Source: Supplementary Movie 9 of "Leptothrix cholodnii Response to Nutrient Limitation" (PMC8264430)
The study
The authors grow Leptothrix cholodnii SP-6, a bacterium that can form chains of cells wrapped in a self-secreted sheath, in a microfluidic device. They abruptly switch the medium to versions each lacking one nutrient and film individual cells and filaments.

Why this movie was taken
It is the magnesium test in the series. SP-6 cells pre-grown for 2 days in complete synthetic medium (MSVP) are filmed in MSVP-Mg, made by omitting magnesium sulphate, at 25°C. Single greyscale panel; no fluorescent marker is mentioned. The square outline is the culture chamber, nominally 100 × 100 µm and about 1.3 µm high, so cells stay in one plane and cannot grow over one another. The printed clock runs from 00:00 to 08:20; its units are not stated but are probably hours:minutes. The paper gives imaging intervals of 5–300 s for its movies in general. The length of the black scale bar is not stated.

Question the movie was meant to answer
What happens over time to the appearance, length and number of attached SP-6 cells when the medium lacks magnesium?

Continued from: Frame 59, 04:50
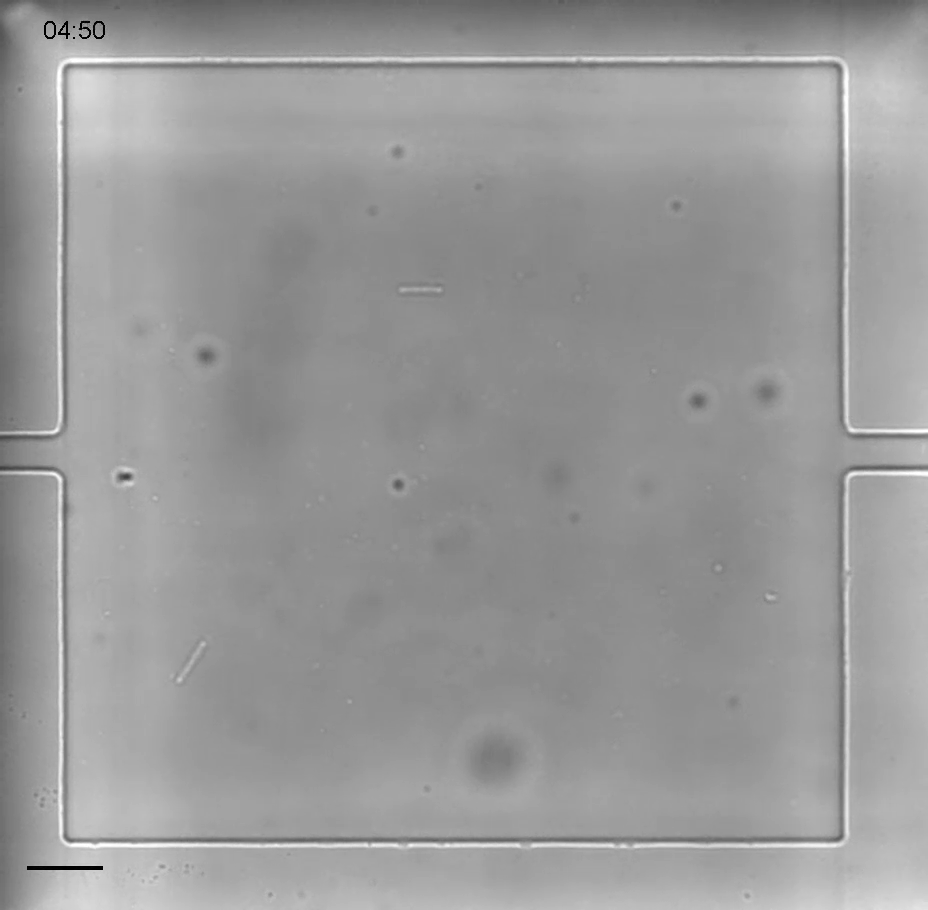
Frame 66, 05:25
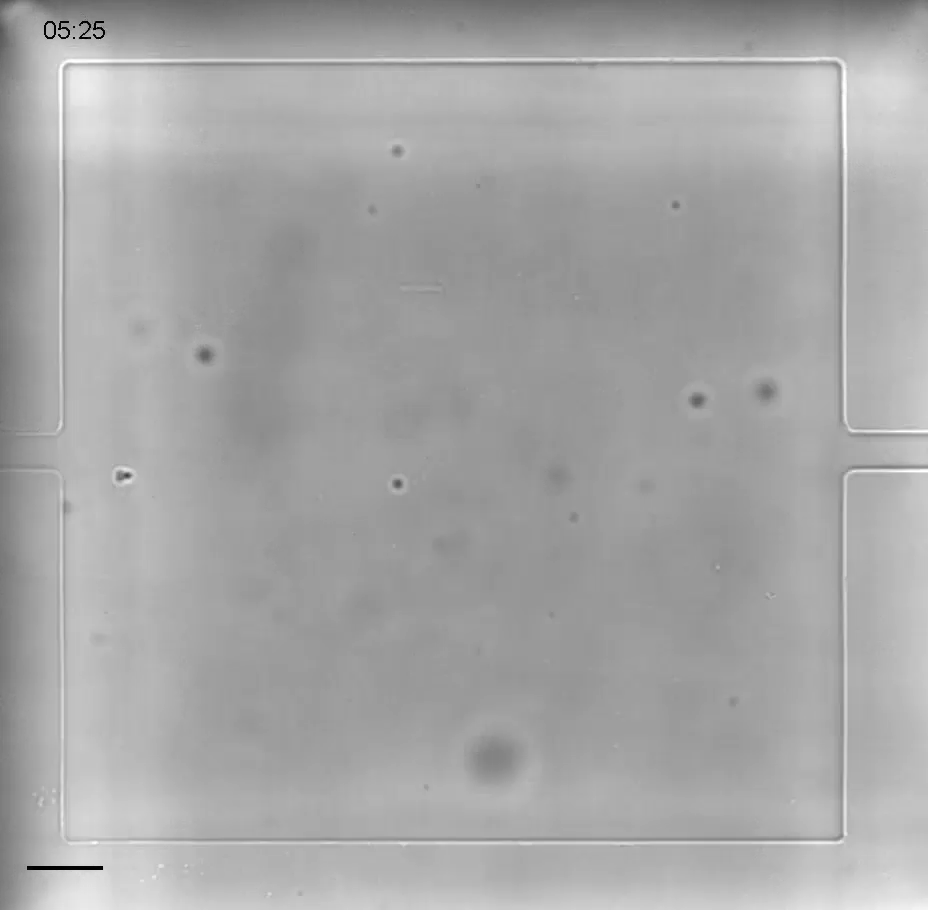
Both SP-6 rods stay unchanged through 05:20, attached at nearly the same angles with no elongation, division or detachment. The upper is near 5.2 to 5.3 µm and the lower near 6.1 µm, so there is no sign of delayed recovery on recycled internal magnesium, such as that freed when ribosomes are broken down, a route known in other starved bacteria. If the contents leaked out at the collapse, that reserve would have gone with them.

Their interiors dim at 05:10–05:15 and brighten again by 05:20 in step with the chamber walls, so this is focus, not loss and refilling of cell contents. The rods keep their reduced length on either side of the swing, as expected of a lasting loss of turgor, though whether the cells died is still untested.

At 05:25 the lower rod can't be seen and the upper is faint, but the walls fade too. Because the lower rod has twice returned from this state, it is probably still attached, though its presence is unconfirmed in this frame.

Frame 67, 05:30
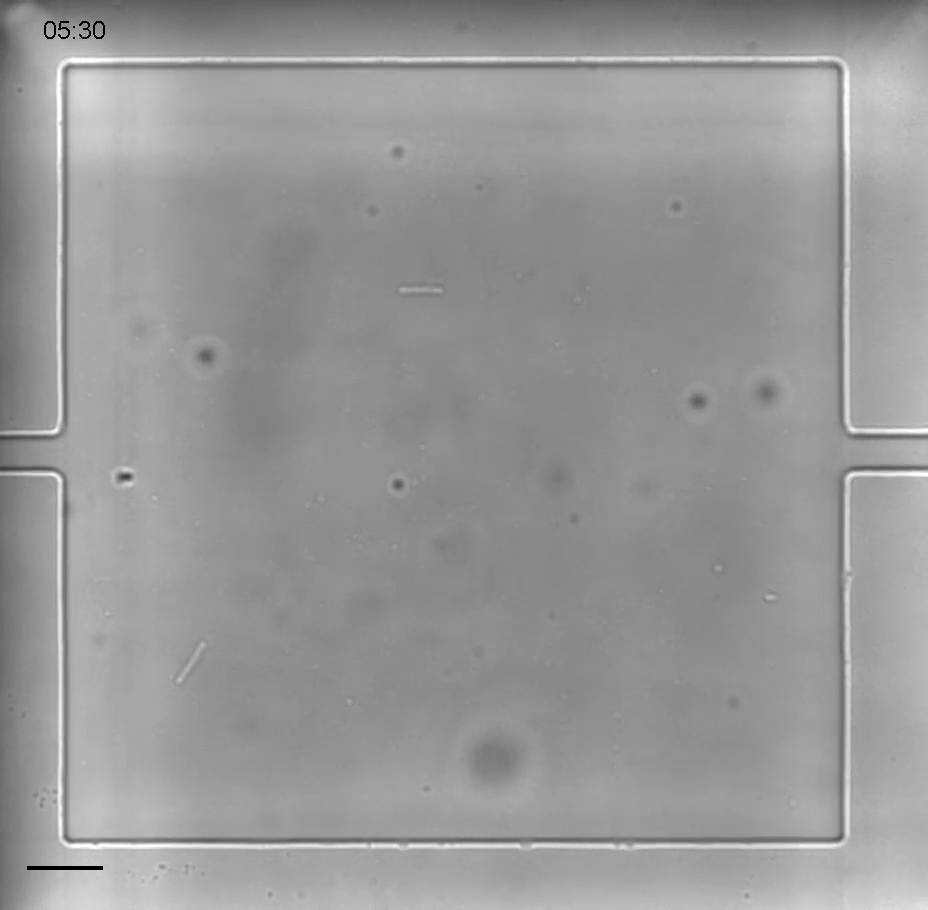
Both SP-6 rods are still attached and not growing, and the lower one was not lost at 05:25. It returns at 05:30 in the same place and at the same angle, in step with the chamber walls, so this third disappearance was again a focus effect and the count stays at two.

The upper rod is about 5.3 µm long and the lower about 6.1 µm, unchanged within error, and neither shows division, bulging or a broken outline. The lower rod keeps slightly brighter ends, so some material may remain at its poles, though edge glare could produce the same look. The clear row of beads seen in the first two hours has not returned.

Long after the collapse, then, the walls hold their shape while the interiors stay weakly refractile. Envelopes held straight by peptidoglycan after their contents leaked out fit both facts. Stalled protein synthesis alone explains the lack of growth but not the lost contents.

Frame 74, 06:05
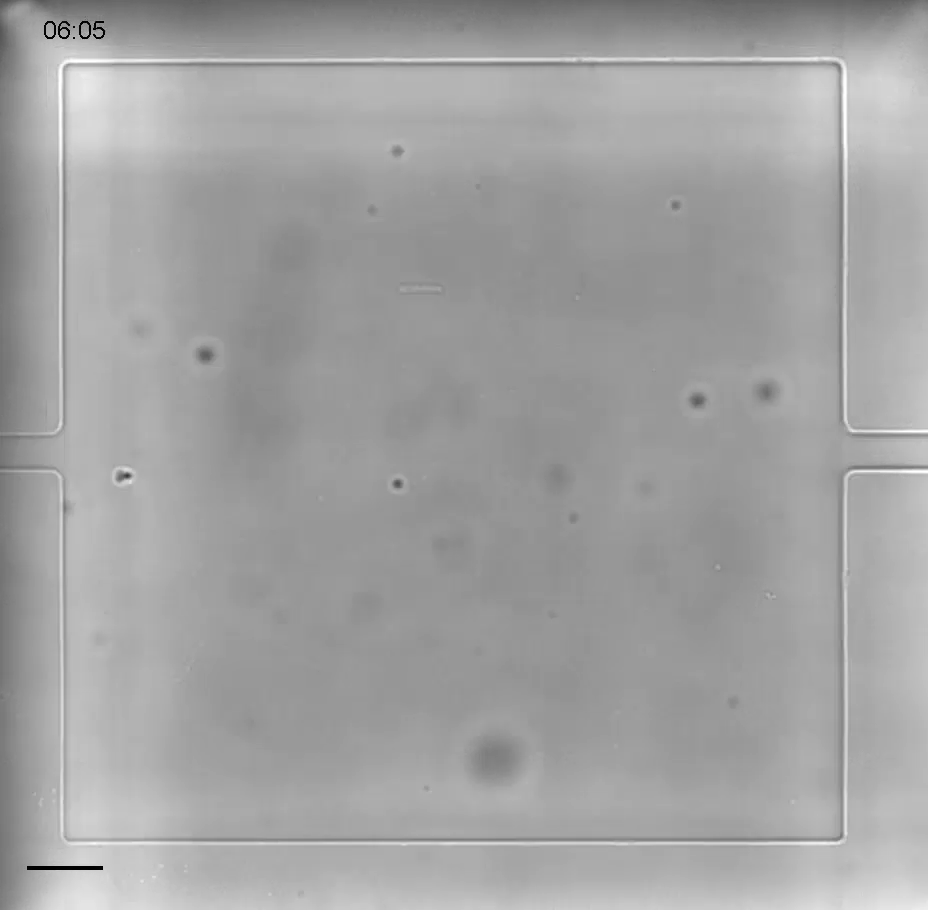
Both SP-6 rods remain attached without growing or dividing through 06:00, at about 5.3 µm (upper) and 6.1 µm (lower) long and at nearly the same angles. Thirty minutes alone could hide slow growth. But if the clock reads hours and minutes, neither rod has gained any length in the more than three hours since the collapse at 02:40; each has lost a little more. Even a ten-hour doubling time should have added over 1 µm to each, and cells in the complete-medium companion double about every 2.5 hours, so elongation has effectively stopped and the count stays at two.

The straight outlines also show no sign that the walls are falling apart. In other bacteria, dying cells can digest their own peptidoglycan with autolysins; here that is either absent or too slow to see. An intact wall still doesn't show that the cell inside is alive.

At 06:05 the upper rod fades and the lower is at most a trace, as the chamber walls thin too. After three such returns, the lower rod is probably still attached.

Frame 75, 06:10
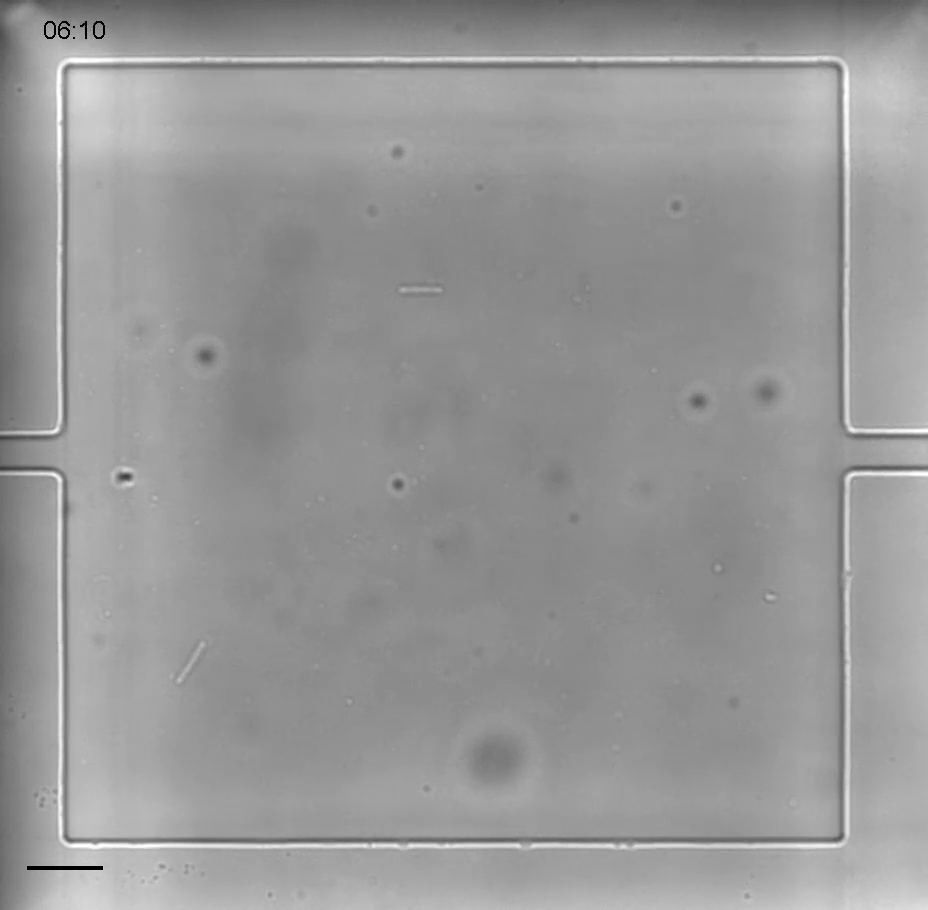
Both SP-6 rods are still attached and not growing. The lower one returns at 06:10 in the same place and at the same angle as the chamber walls sharpen, so its fourth disappearance was again a focus effect and the count stays at two.

The upper rod is about 5.3 µm long and the lower about 6.1 µm, both unchanged within error, with no constriction, bulge or break. The lower rod looks fairly even along its length, with only slightly brighter ends, and the upper is similarly plain. Neither has regained the row of beads seen in the first two hours, so nothing suggests that the cells are rebuilding their contents or refilling stores. The firm hold on the surface probably comes from adhesive material laid down earlier, which could outlast the cell's metabolism. Dead but intact envelopes are the likelier state; dormancy is not excluded without a viability test.

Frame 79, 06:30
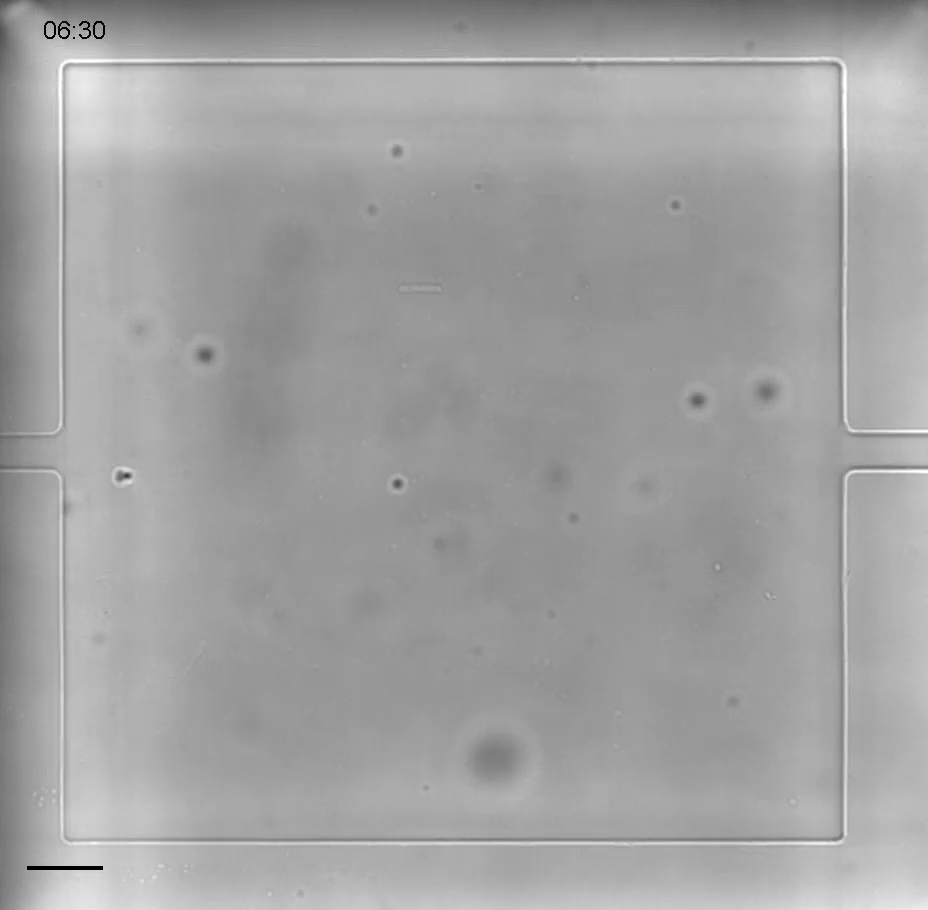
Both SP-6 rods stay attached and show no growth or division through 06:25. The upper remains about 5.3 µm long and the lower about 6.1 µm, at nearly unchanged angles and with no sign of breakdown or regained beads. Twenty minutes adds little on its own, but it extends the growth stop under magnesium omission without any hint of recovery.

At 06:30 the upper rod is reduced to a pale outline and the lower to a faint trace in its old place and at its old angle, as the chamber walls thin in the same step. The lower rod is therefore very probably still there, and the count stays at two. The same rods, about as far out of focus at 01:00, still showed bright separate beads. Fading almost completely now therefore points to contents that are dilute, close to the medium in refractive index, as expected of a leaky or emptied cell. It does not show when, or whether, the cell died.

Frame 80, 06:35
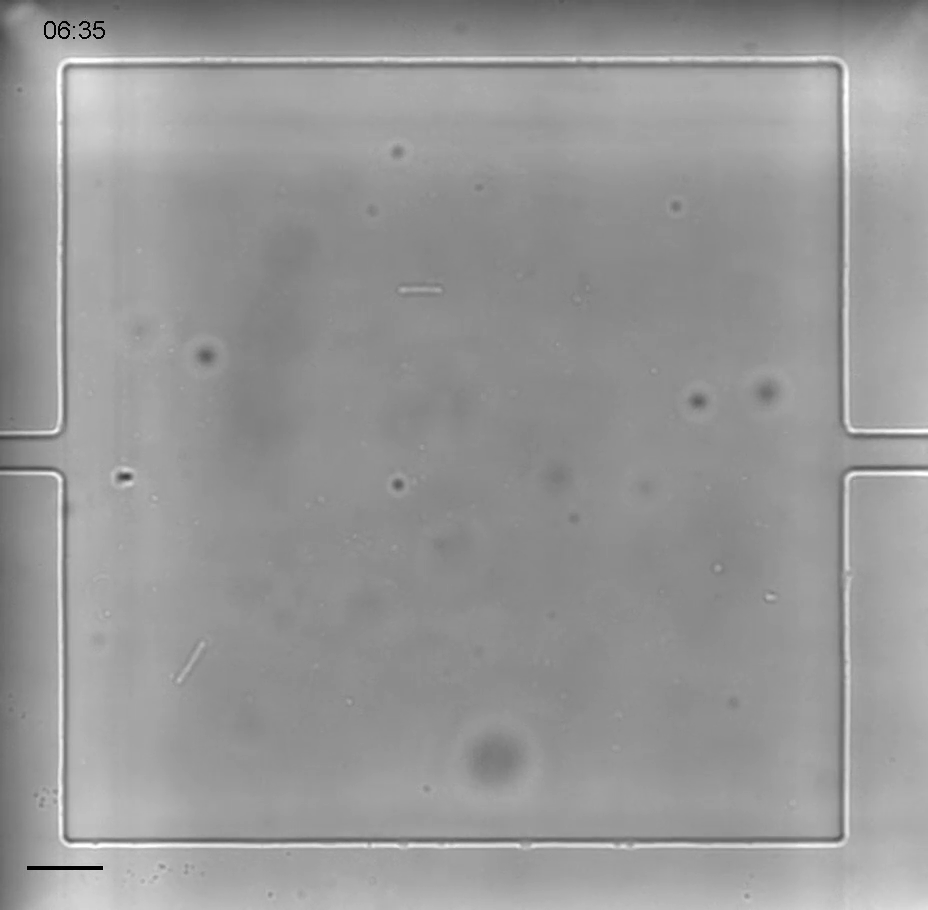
Both SP-6 rods are still attached and not growing. The lower one regains clear contrast at 06:35, in the same place and at the same angle as its faint trace at 06:30, while the chamber walls thicken in the same step. Its fading was therefore again a focus effect, and the count stays at two.

The upper rod is about 5.3 µm long and the lower about 6.1 µm, unchanged within error, with no constriction, bulge or break. Both show a fairly continuous pale core, and the lower has slightly brighter ends, but the early row of beads is still missing. That core reaches only about a third of the contrast the rods had in equally sharp frames before the collapse, so it does not show retained cytoplasm; the wall of an emptied cell can focus light in the same way. An emptied envelope fits best, though dormancy under magnesium omission is not excluded.

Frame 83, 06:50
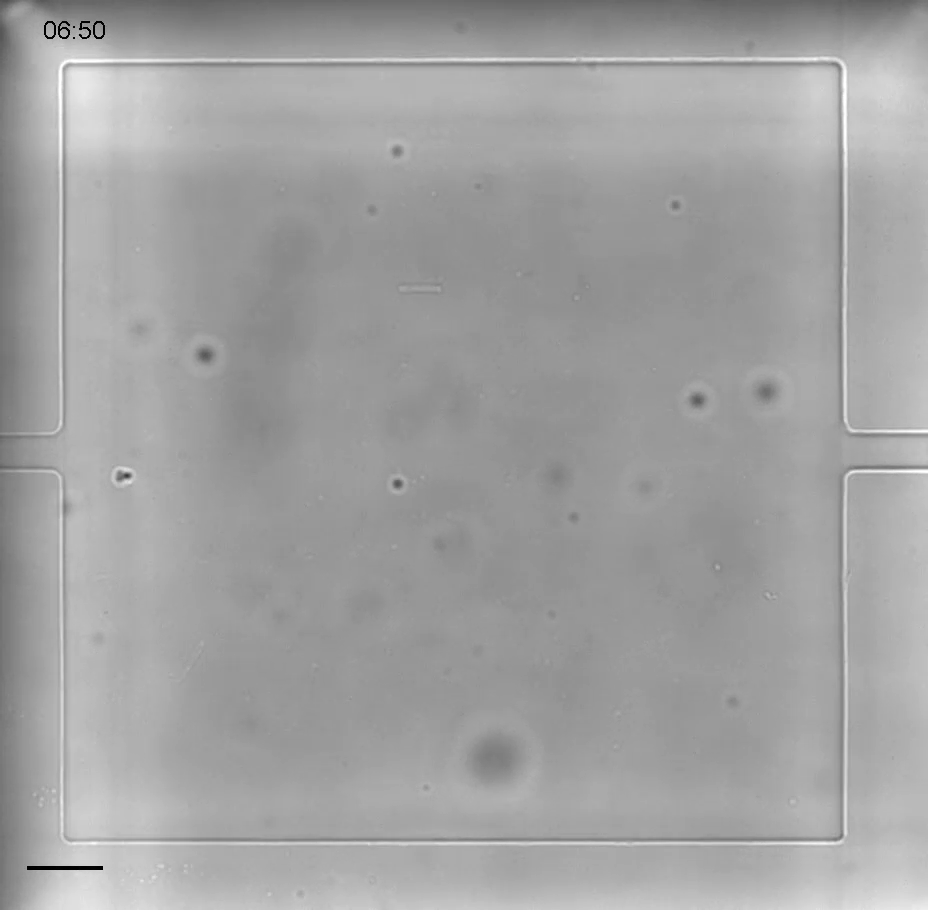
Both SP-6 rods stay attached without growing or dividing. At 06:40 they match 06:35, about 5.3 µm (upper) and 6.1 µm (lower) long at nearly unchanged angles. That extends the growth stop since 02:40 to roughly four hours, if the clock reads hours and minutes, with no sign that either cell is adapting to the missing magnesium.

At 06:50 the lower rod fades to a faint line in its old place and the upper to a pale outline as the chamber walls thin, so this is again focus and the count stays at two. The upper rod keeps its full length and straight sides, so its wall still holds its shape. Its interior looks much like the surrounding medium, without beads or a visible cross-wall. A beaded, intact rod at about this focus, as at 01:00, looked quite different, so an emptied or heavily leaked envelope is the better match. Viability itself is not tested.

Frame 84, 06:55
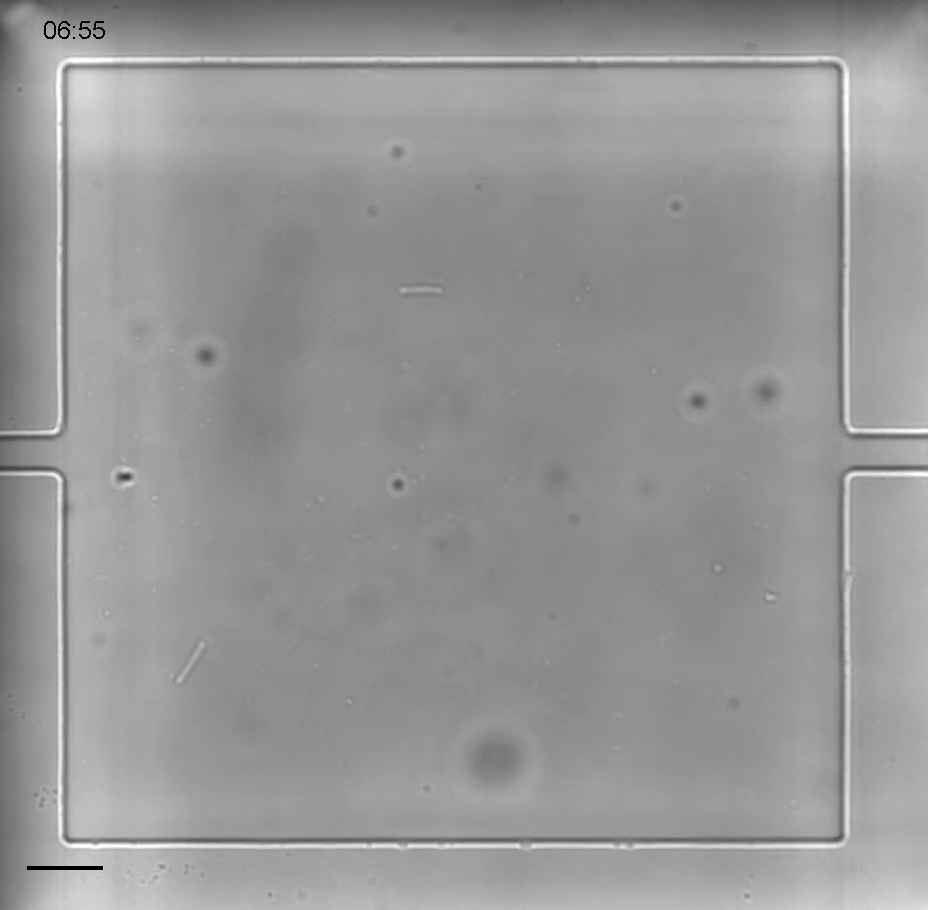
Both SP-6 rods are still attached, with no growth or division over these five minutes. The lower one regains contrast at 06:55 along the line of its faint 06:50 trace, as the chamber walls thicken, so its fading was again focus and the count stays at two. The upper rod is about 5.2 µm long and the lower about 6.0 µm, unchanged within error, and both remain straight and unbroken.

The upper rod shows a pale core again. How strong that core looks depends on focus, but its weakness does not: in equally sharp frames it is far dimmer than in the first two hours, and no beads return. The lower rod keeps slightly brighter ends. Cells that have stopped making protein and wall for lack of magnesium would be this static, but dead cells held in shape by their peptidoglycan explain both the stillness and the missing contents.

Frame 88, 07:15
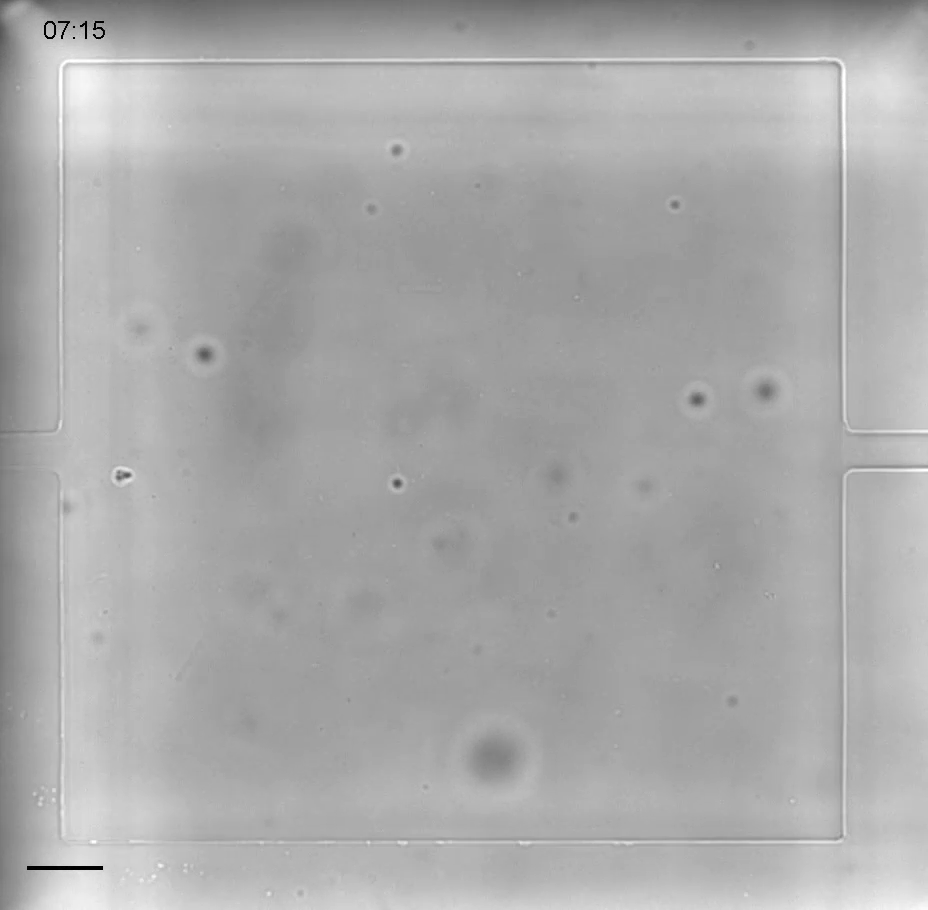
Both SP-6 rods stay attached without growing or dividing through 07:10. The upper is about 5.2 µm long and the lower about 6.0 µm, at unchanged angles, with straight outlines and no returning beads. If the clock reads hours and minutes, there has now been no gain in length for four and a half hours since 02:40. Any magnesium the cells could free by breaking down their own ribosomes has therefore not restarted visible elongation.

At 07:15 both rods nearly vanish in a single step, leaving faint traces in their old places, while the chamber walls thin sharply. This is very probably focus again, not detachment, so the count stays at two. The upper rod, which kept a clearer outline in earlier fades, now disappears almost as fully as the lower. The earlier difference between them therefore probably reflected focus or height more than a difference in physiology. The focus shift is stronger than any in the first two hours, so this frame by itself says nothing about how empty the rods are.

